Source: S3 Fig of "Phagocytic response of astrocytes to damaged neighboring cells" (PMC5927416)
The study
The authors use a short-pulsed laser (800 nm femtosecond or 532 nm nanosecond) focused through the microscope to kill or damage single cells in cultures of mouse cortical cells or of an astrocyte cell line (Ast-1), and film how nearby astrocytes behave afterwards.

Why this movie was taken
Other recordings used isolated cells; here the target is one astrocyte in a cluster of five that share membrane contacts. The laser is scanned along a short line in the target cell to lyse it; the other four are not irradiated. Single panel, phase contrast, 63x oil objective, no fluorescent marker. The cells are probably primary mouse cortical astrocytes, but the caption does not say so. The printed clock runs from 00:00:00 to 01:23:10 (read as h:min:s), about 10 s per frame if evenly spaced. The moment of the laser exposure is not stated on the clock. Scale bar 10 µm.

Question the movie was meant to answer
What do the other cells of a cluster do, if anything, after one member is lysed, and do they all behave alike?

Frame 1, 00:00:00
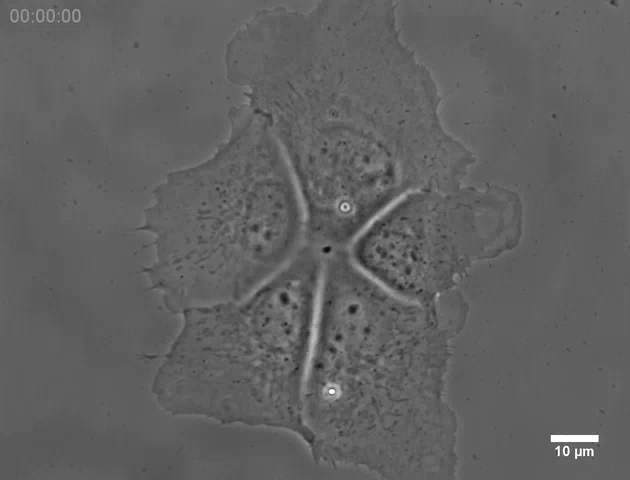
Five flat astrocytes, probably primary mouse cortical cells, form a small island in which each has neighbours on two sides and a free edge facing bare substrate. All five converge on a common centre. Their nuclei, with dark nucleoli, lie toward that shared centre, while thin lamellae spread outward, so each cell appears polarised away from its neighbours, as is common when contact suppresses protrusion. The free edges mix broad, smooth lamellipodia, notably on the top and right cells, with scalloped margins and short spikes on the left cell, probably retraction fibres or filopodia at adhesions. Fine dark threads in the cytoplasm are probably mitochondria.

The bright lines between cells are phase halos where thicker cell bodies abut; they mark the borders but cannot show which junctions are present. In other astrocyte cultures, N-cadherin junctions transmit actomyosin tension and connexin-43 gap junctions pass calcium and small molecules. Lysing one cell would remove a mechanical partner, spill contents such as ATP and expose a new free edge, so the neighbours might retract, extend toward the gap or do nothing.

At present all five cells look intact: nuclei are smooth-outlined, cytoplasm is textured, lamellae are spread and borders are continuous. No cell shows lysis, and the target is not yet identifiable.

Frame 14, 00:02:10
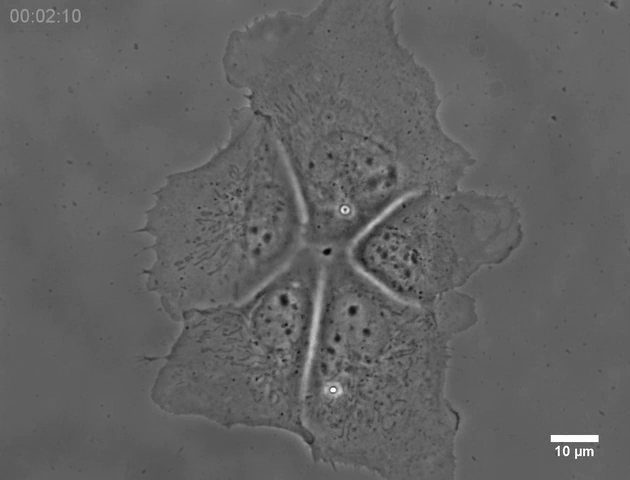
The cluster is still in its baseline state: all five astrocytes keep smooth-outlined nuclei, textured cytoplasm and unbroken shared borders, so no cell has yet been visibly lysed. This interval serves as an internal control for how much these cells move on their own.

That movement is confined mainly to the free edges. Between the right and lower-right cells, a small thin lobe advances about 2 µm over bare substrate, roughly 1 µm/min, a rate consistent with Arp2/3-driven actin polymerisation in a lamellipodium. The right cell's broad lamella instead loses its smooth rounded outline and becomes angular and creased without net advance, probably because ruffling and local retraction balance protrusion. A short dark fold on the lower-right cell's outer margin is probably another ruffle. The contacting sides stay put, which fits the earlier idea that contact suppresses protrusion.

The threadlike mitochondria look crisper, but a slight focus change could explain that.

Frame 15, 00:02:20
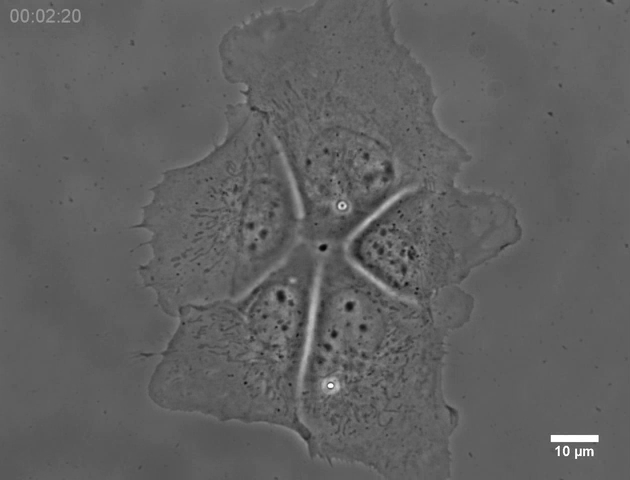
The five astrocytes remain intact and do not respond visibly over these 10 seconds: every nucleus keeps its outline and nucleoli, the cytoplasm stays textured, and all shared borders are unbroken. The whole island and the debris on bare substrate move together by just under 1 µm, so this is a stage or sample shift, not cell migration or contraction of the cluster.

Lysis would be expected to disrupt a cell's contents within seconds, by membrane rupture and ion and water entry, and none of the five shows swelling, blebbing or loss of texture. The lamellae on the right and lower-right cells alter only in fine folds, within the ruffling already seen at baseline. The sharper outline of the top cell's nucleus probably reflects a small focus change. The target therefore still cannot be identified, and these frames extend the baseline against which the neighbours' behaviour can be judged.

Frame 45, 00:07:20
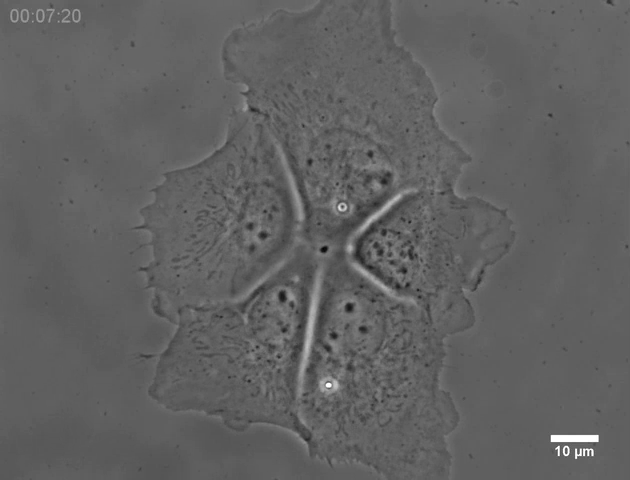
The five astrocytes still behave as an intact, contact-polarised island: over these five minutes no cell lyses, and remodelling stays mostly at the free edges. Nuclei, nucleoli and mitochondrial threads persist in every cell, and their changing sharpness comes and goes with focus.

The edges protrude and retract locally. The right cell's lamella shortens by roughly 1-1.5 µm at its tip and develops a dark fold along its lower margin, probably a ruffle lifting where adhesion is weak. The lower-right cell extends its lobe beside the right cell by about 2 µm and replaces its earlier marginal fold with a small flat lobe, and the lower-left cell pushes out a similar one below. The left cell draws back slightly between spikes that stay in place, supporting retraction fibres there, but just below, next to the lower-left cell, it advances a ruffled lobe by 1-2 µm. Opposite movements in neighbouring cells, and even within one cell, argue for local actin turnover rather than a shared contraction.

A small bright spot becomes prominent at the right cell's inner apex and persists, though fainter by the end. It may be a bleb or vesicle, but without loss of cell contents it is not evidence of lysis.

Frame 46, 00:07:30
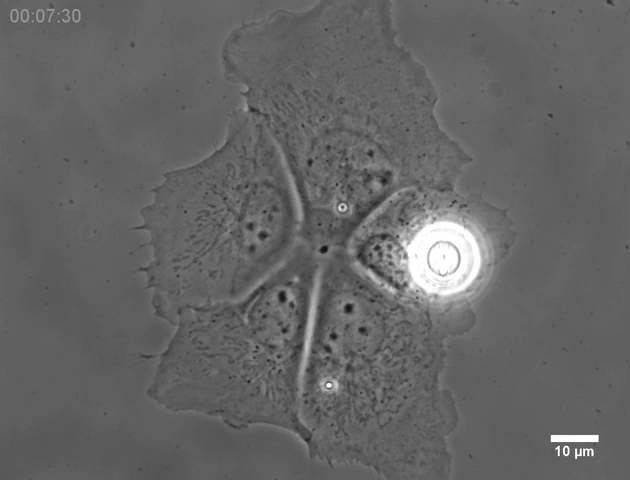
The laser has now hit the right astrocyte, which identifies it as the target and dates the exposure to between 00:07:20 and 00:07:30. A strongly refractile, ringed disc about 15 µm across sits over its cytoplasm beside the nucleus. It is probably a gas bubble left by laser-driven plasma and vaporisation; a fluid-filled bleb would normally look much fainter in phase.

The target cell is already changing beyond the bubble. Its nucleus looks smaller, darker and sharp-edged against the inner apex, although the bubble may hide part of it, and its cytoplasm has coarsened into dark granules. The halo along its border with the top cell loses about a third of its contrast and sits roughly 0.5-1 µm farther toward the top cell, while the halo along its lower border does not dim. The target may be swelling as water enters through a torn membrane, or the border may be recoiling as its pull is lost; stray bubble light could add to the dimming. Its outer lamella is still spread, so collapse is incomplete.

The four neighbours keep their nuclei, threadlike mitochondria and free margins. Ten seconds is enough for a calcium or ATP signal, which phase contrast cannot show, but their free edges have not visibly moved.

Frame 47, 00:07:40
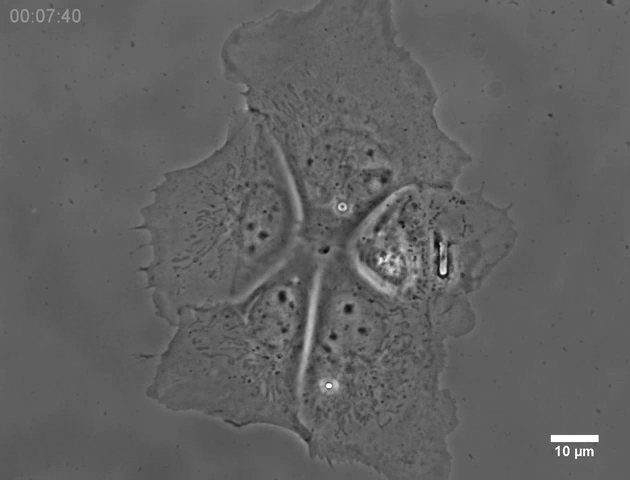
The target astrocyte is now dying in place: its organelles break down while its outline stays attached. The disc has vanished within 10 seconds, as expected of a gas bubble redissolving, and exposes a straight, refractile scar about 7-8 µm long between nucleus and outer lamella. This matches the line scan and is probably coagulated protein or marked substrate.

The target's nucleus has turned from dark and granular to coarsely bright inside a dark rim, probably chromatin clumping as ions and water flood through the torn membrane. Most of its cytoplasm now holds separate dark dots, as mitochondria look when calcium overload swells and fragments them. The lamella stays spread, so its adhesions have not yet released.

With the bubble gone, the halo along the target's border with the top cell is still dimmer than before the exposure and still displaced toward the top cell, while the lower border stays bright. The change at the upper border is therefore not just bubble optics, and swelling or released tension in the target probably contributes.

The four neighbours keep their nuclei and free margins, and show no clear retraction or advance into the target's territory.

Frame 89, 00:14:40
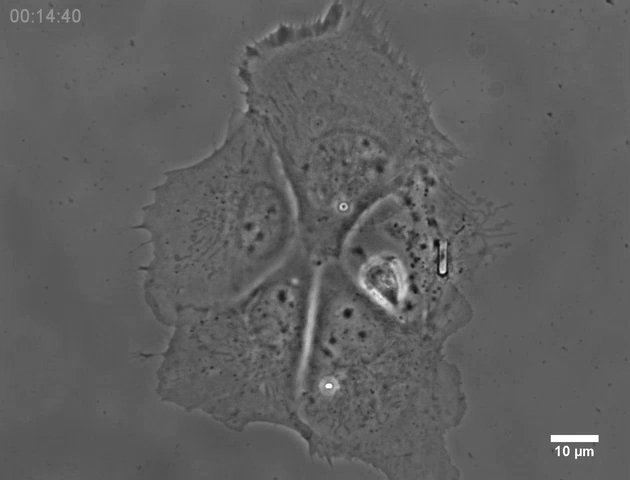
The lysed astrocyte is now becoming a corpse, and its neighbours respond unequally. Within about 70 seconds its outer lamella has largely broken down, leaving branched fibres on the substrate, probably retraction fibres and membrane-cytoskeletal remnants still held at adhesions. Its nucleus condenses into a refractile, sharply rimmed body, as in pyknosis, though the speed fits direct laser necrosis better than apoptosis. Coarse dark granules, probably swollen organelles, lie beside cleared cytoplasm. Meanwhile its border with the top cell bows outward by about 1.5 µm, and the dark spot at the cluster's junction slides 2-3 µm away from it by about 00:09:30. Elastic recoil after the target's pull is lost could do this, as could swelling of the corpse.

The top cell reacts first at the wound: by 00:08:20-00:09:00 a dark, ruffle-like fold rises where it meets the corpse, moves back 3-4 µm into the cell and is gone by about 00:11:20. From about 00:09:00-00:10:00 its far margin also thickens into dark ruffles, then draws in by roughly 4-5 µm, leaving fine spikes. Actomyosin contraction, perhaps triggered by calcium or ATP or by lost tension, could do this, but timing alone does not prove the cause.

The lower-right cell briefly folds its lobe beside the corpse near 00:08:20-00:08:50, then advances its free edge by 2-3 µm; the lower-left retracts 1-2 µm, and the left barely moves. The latter changes are near baseline scale. No neighbour has clearly covered the corpse.

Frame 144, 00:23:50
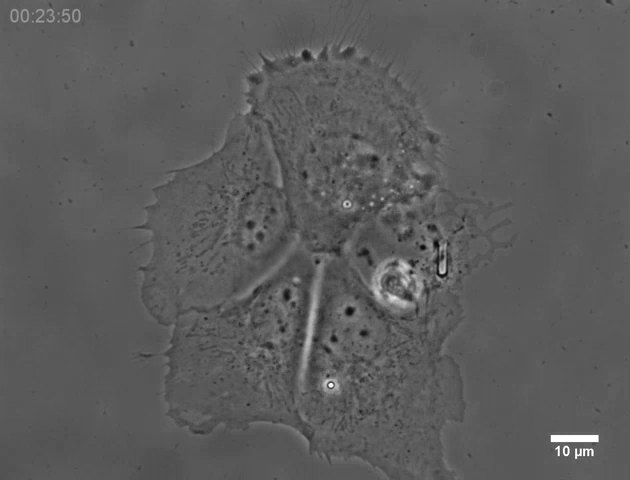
The top astrocyte partly reverses its polarity: it withdraws from bare substrate and becomes active along its border with the corpse. Its far margin draws in by another 5-8 µm, leaving long, fine retraction fibres, and its outer flank also retreats. Over the same minutes its cell body looks thicker, the smooth border halo facing the corpse breaks up, and an irregular, granular front pushes about 2 µm into the outer part of the dead cell's territory. Small bright vesicles appear behind this front from about 00:18:00, roughly ten minutes after lysis, and then accumulate; they are probably macropinosomes or phagosomes taking up fluid and debris. In similar laser-lysed astrocyte cultures, ruffling and vesicles at the edge nearest the dead cell are the scored onset of phagocytosis, on average after 9 min (PMC7686466). Rear contraction paired with Rac-driven protrusion toward debris would explain this, with ATP or exposed phosphatidylserine as possible cues. Phase contrast cannot distinguish engulfment from crawling over or under the remains.

The corpse's condensed nucleus rounds up and shifts 2-3 µm away from the cluster centre, before any neighbour visibly reaches it, so probably by shrinkage and detachment.

The lower-left cell, from about 00:16:30, pushes ruffling lobes 3-4 µm out from its free margin. The left cell barely moves and the lower-right mainly adjusts its free edge, so the response remains unequal.

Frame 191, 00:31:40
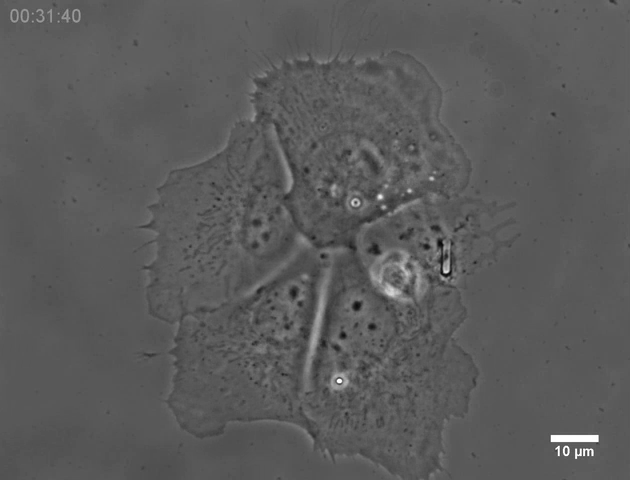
The top astrocyte is still the most active neighbour, but it is now spreading again over bare substrate. Retraction of its far spiky margin slows, drawing in another 2-4 µm, and has nearly stopped by the end. From about 00:26:00 a thin flap appears on its outer flank beside the corpse, and after about 00:29:00 the flank and far outer corner grow a broad, smooth lamella, advancing roughly 4-5 µm. This probably marks a local switch from RhoA-driven contraction to Rac/Arp2/3-driven protrusion, since the far margin is still drawing in while the flank spreads.

Along the corpse, the granular front consolidates into a smooth, bright-edged border with little further advance, so the top cell has not covered the remains. The vesicles behind it grow brighter and more distinct until about 00:29:30; fewer are visible by the end, perhaps through fusion, dissolution or transport, although focus worsens then.

The lower-right astrocyte pushes its outer lobe 2-3 µm, and the lower-left extends the lobe at its lower margin by another 2 µm or so, while the left changes little. The corpse persists; its dimmer nucleus coincides with a focus shift and does not show clearance.

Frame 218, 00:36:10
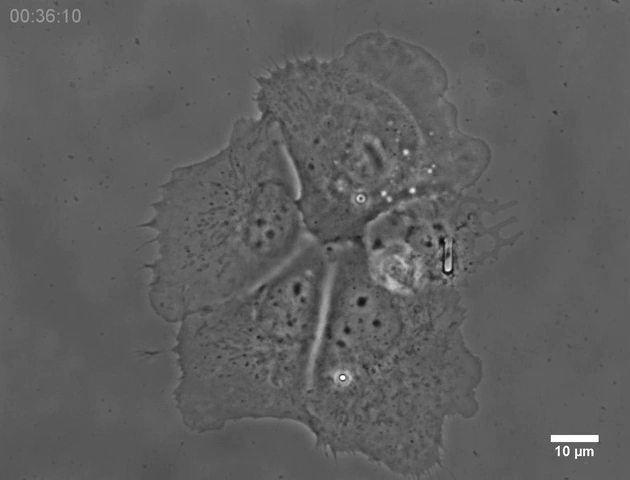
The top astrocyte is now repolarising toward bare substrate, with a broad lamella growing from its far outer corner and flank rather than over the corpse. By 00:33:20 or so, a curved boundary separates its granular cell body from the thin, organelle-poor sheet beyond. That sheet advances another 3-5 µm in two lobes, folding and flattening unevenly along the flank. This is probably Arp2/3-driven lamellipodial growth, with the boundary perhaps marking a transverse actomyosin arc. The remaining spiky margin changes little, but the smooth lamella has replaced its outer part, so contraction and protrusion now coexist in different sectors of one cell.

Bright vesicles spread from the corpse-facing border toward the arc, consistent with transport or new macropinocytosis. The border becomes more irregular but advances little, and the corpse is still present without clear engulfment.

The lower-right astrocyte adds only about 1-2 µm to its outer lobe, which carries a dark ruffle on the way. The lower-left draws in its outer side by 1-2 µm and becomes scalloped there, and the left stays nearly static, so the responses stay unequal.

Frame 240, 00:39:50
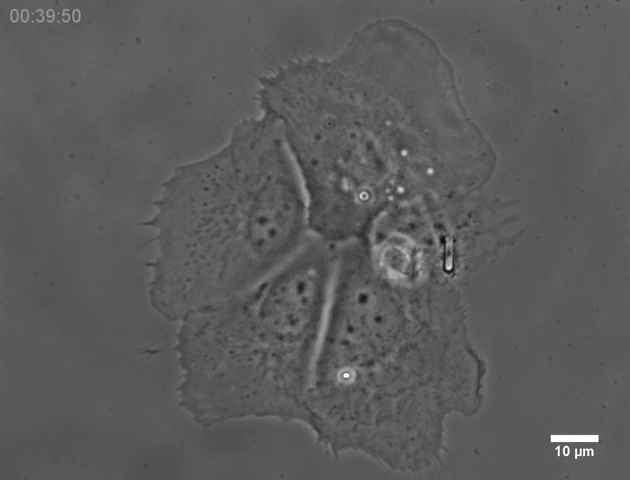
The top astrocyte is joining its separate protrusions into one leading lamella aimed at bare substrate. The notch between its two lobes fills in by about 4-5 µm, while its far corner advances roughly 2-3 µm and the lobe beside the corpse only about 1 µm. At that lobe a dark ruffle rises near 00:38:00, then flattens as the edge spreads, consistent with Arp2/3-driven protrusion that gains adhesion unevenly. The curved boundary behind the sheet fades, so if it was an actomyosin arc it was transient, although focus may contribute.

Along the corpse, the top cell's border becomes more broken and its vesicles fewer, without clear engulfment. The condensed nucleus shifts about 1 µm back toward the top cell, and some living borders move similarly while the laser scar stays fixed. Slight traction within the cluster is possible.

The lower-right cell ruffles its outer lobe, the lower-left draws in its outer corner by about 2 µm, and the left cell's free edge hardly changes. Responses remain unequal.

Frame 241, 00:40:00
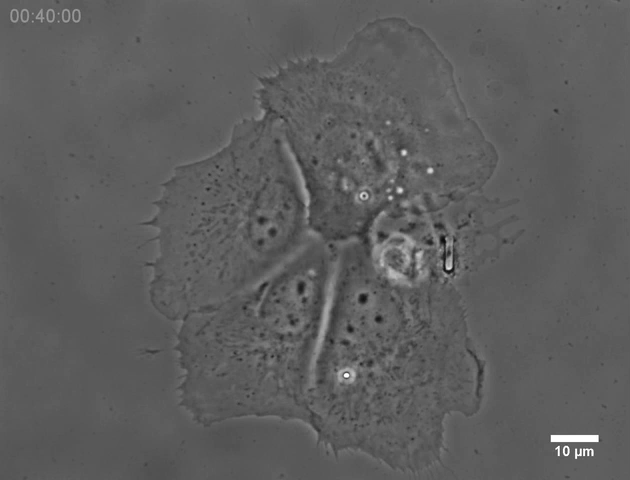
The system hardly changes in these 10 seconds, but sharper focus, seen in the mitochondrial threads of all the living cells, shows more of how the top astrocyte meets the corpse. Its lamella continues past the outer corner as a thin, curved flap whose dark, uneven margin reaches about 3 µm into the upper part of the dead cell's territory. Lamellipodia rarely grow that far in 10 seconds, so the flap was probably already there and out of focus. My earlier view that this border scarcely advances may therefore miss a sheet too thin to see clearly, probably built by Arp2/3-driven actin. Phase contrast cannot tell whether it lies over or under the remains.

The corpse's condensed nucleus, dark granules and peripheral fibres persist, so there is no visible engulfment or clearance. The other three neighbours hold their shapes, including the lower-right cell's marginal fold, and their inactivity beside the top cell's flap keeps the response unequal.

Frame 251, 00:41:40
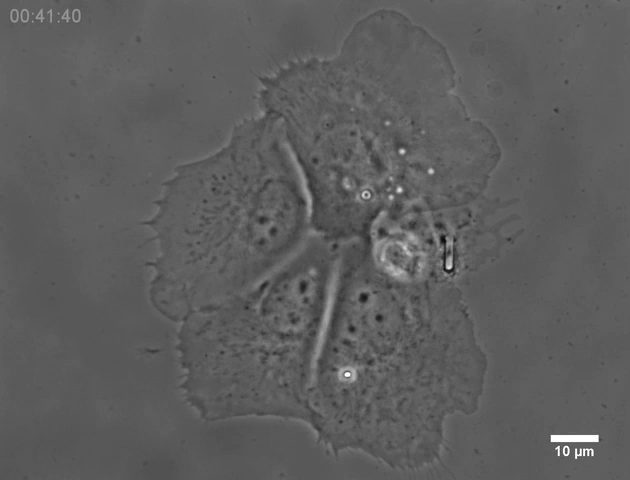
The lower-right astrocyte unfolds a ruffle into flat lamella on its free edge: the dark marginal fold lasts until about 00:40:30, is gone by 00:40:50, and the margin just above it then lies roughly 1-2 µm farther over bare substrate. Upward-folded actin sheet probably settled and adhered while Arp2/3-driven protrusion continued. Defocus may help hide the fold, but it would not move the edge outward.

The top astrocyte keeps spreading away from the wound: its far lobe extends about 2 µm and its outer corner less than 1 µm. A shallow notch reopens between them, so the merger into one leading lamella was incomplete and the sectors still protrude unevenly. Its corpse-facing flap loses its dark fold and becomes smoother, but gains little ground.

The lower-left cell does the opposite: it keeps withdrawing its outer corner, by about 2 µm, and leaves short spikes, so local retraction and adhesion dominate there. The left cell hardly moves. The corpse's nucleus, granules and outer fibres persist without visible clearance. Two neighbours are therefore protruding actively, but mainly toward open substrate.

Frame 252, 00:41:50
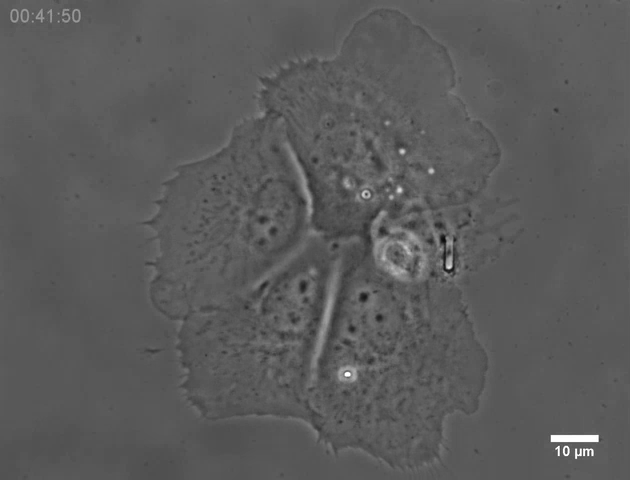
The living astrocytes and the corpse do not change measurably over these 10 seconds. The top cell's two outer lobes and the notch between them keep their positions, as does the lower-right cell's newly flattened lamella. At the roughly 1 µm/min seen earlier, actin-driven protrusion would add only about 0.2 µm in this time, so a still edge does not mean that spreading has stopped.

The corpse's condensed nucleus shows clearer concentric rims while its outer fibres look fainter. Fine texture in the living cells changes too, so a small focus shift explains this better than further chromatin condensation or clearance of the remnants. The top cell's thin corpse-facing edge and its bright vesicles also stay in place, giving no sign of engulfment, and the left and lower-left cells remain quiet.

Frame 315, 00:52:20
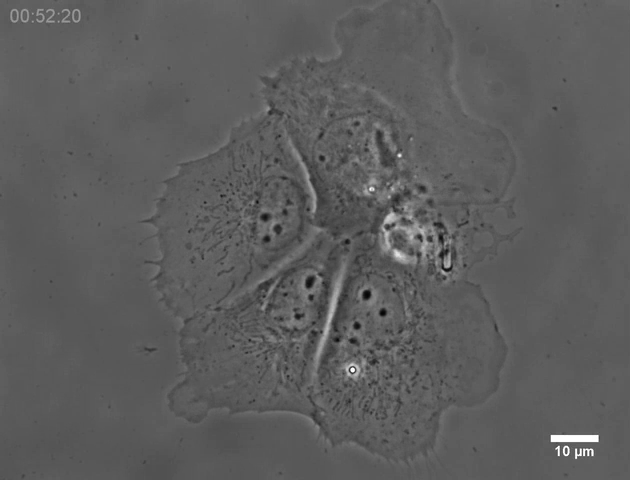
Three of the four surviving astrocytes now protrude at the same time. The top cell's outer corner advances 3-4 µm, its far lobe at least 2 µm, and the notch between them becomes a shallow curve. Its lamella also widens along the upper edge of the corpse's territory. The lower-right cell extends its outer lobe 4-5 µm, including the shoulder below the laser scar. The lower-left cell switches from withdrawal back to protrusion: a rounded lobe grows 4-5 µm from its outer corner from about 00:46:00-00:47:00 and carries a dark ruffle near 00:50:40. Arp2/3-driven protrusion probably underlies all three, whereas the left cell loses its small lower lobe.

The corpse's refractile nucleus compacts and shifts about 3 µm toward the top cell while the scar stays put, supporting traction by the top cell or collapse of the remains. The living cell bodies also drift 1-2 µm toward the scar, which favours some traction. Dark granules lie beside the top cell's border, and its bright vesicles dwindle, perhaps through fusion or dissolution, although sharper focus contributes. Complete engulfment is not visible.

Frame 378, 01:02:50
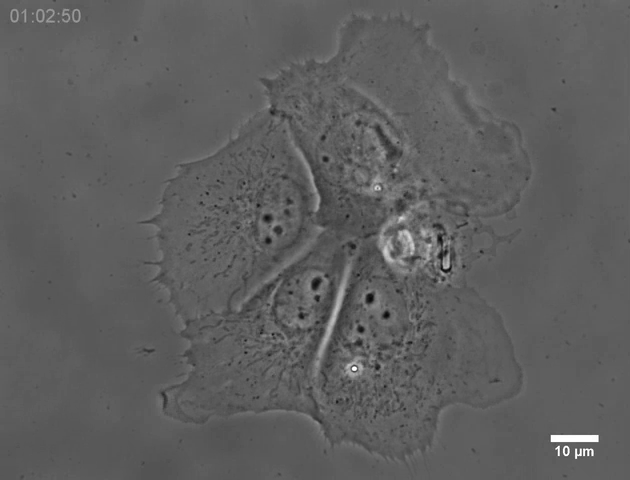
The top astrocyte is now redistributing its protrusion: its far lobe withdraws while its outer corner keeps advancing beside the corpse. Mostly after 00:57:40, the far margin draws in by about 3 µm and becomes spiky, while the outer corner gains 2-3 µm and a dark ruffle forms along the flank between them. Local actomyosin contraction in one sector and Arp2/3-driven growth in another probably coexist.

Near the top cell's corpse-facing border, curved, bright-edged folds become clearer around the corpse's refractile nucleus, and the dark granules beside it are less distinct. The uppermost peripheral fibre is no longer visible where the top cell's lamella has widened. This is the best hint so far of wrapping or overlap, although collapsing corpse membranes could look similar, so internalisation is not shown.

The lower-right astrocyte advances its outer lobe about 3 µm, and the lower-left extends its lobe 1-2 µm with a ruffled tip. The left cell remains nearly static, so responses still differ.

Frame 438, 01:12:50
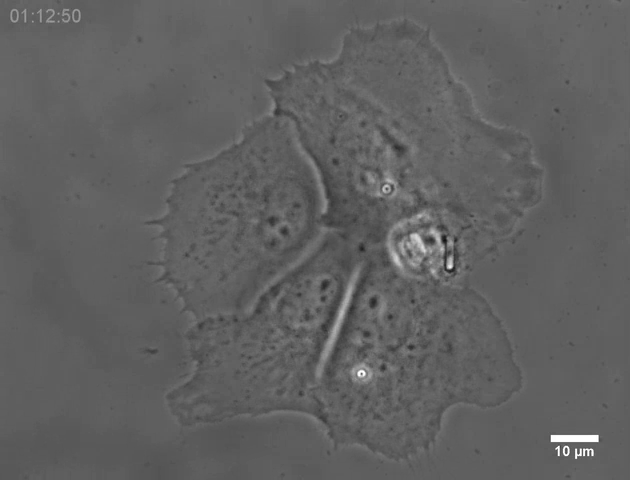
The top astrocyte is still extending beside the corpse while its far margin pulls in, so its protrusion shifts further toward the dead cell's flank. Allowing for a sample shift of about 1 µm, its outer corner gains 1-2 µm and its lower edge spreads a few micrometres into the area of the branched remnant fibres, which are now mostly indistinct. The far margin withdraws by 1-2 µm, leaving spikes. Local Rac/Arp2/3-driven growth and actomyosin contraction probably still coexist.

The corpse packs more tightly: its refractile nucleus moves about 2 µm toward the fixed laser scar, and the junctional centre of the cluster follows by roughly 1 µm. Neighbours pushing in or the remains shrinking could do this. Its dark granules reappear when focus sharpens near 01:06:10, so their earlier dimming was not evidence of clearance, and engulfment remains unproven.

The lower-left cell keeps ruffling without net advance: the ruffle leaves its tip for the lower margin by 01:04:30, both carry one again near 01:09:50, and the tip ends about 1 µm farther in. The lower-right cell stops advancing, and the left stays quiet. Nuclei and mitochondria fade together through defocus, not injury.

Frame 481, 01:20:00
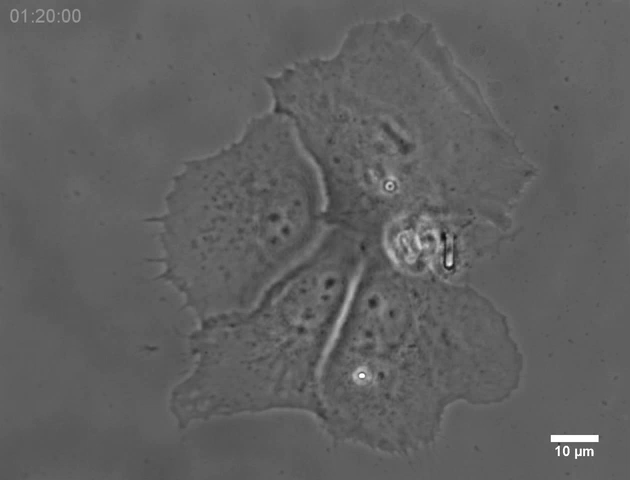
The top astrocyte has stopped advancing beside the corpse and is pulling its leading lamella taut. Between about 01:14 and 01:16 its outer flank fills the remaining notch by 3-4 µm and becomes nearly straight, with a band behind the edge that may be an actin fold or transverse bundle. The outer corner above the corpse then narrows: its sides draw in by 2-4 µm, and a bright-edged fold forms at its lower tip, probably where the sheet lifts as adhesions release. Arp2/3-driven filling followed by actomyosin tension along the edge would explain this. The far margin stops withdrawing and loses most of its spikes.

The corpse's refractile contents shift about 1 µm away from the fixed scar, so their earlier approach was not steady. A branched remnant fibre beside the scar is distinct again, so its fading did not prove clearance. Engulfment is still not shown.

The lower-left and left cells draw in about 1 µm at their free edges, near baseline, and the lower-right hardly changes.

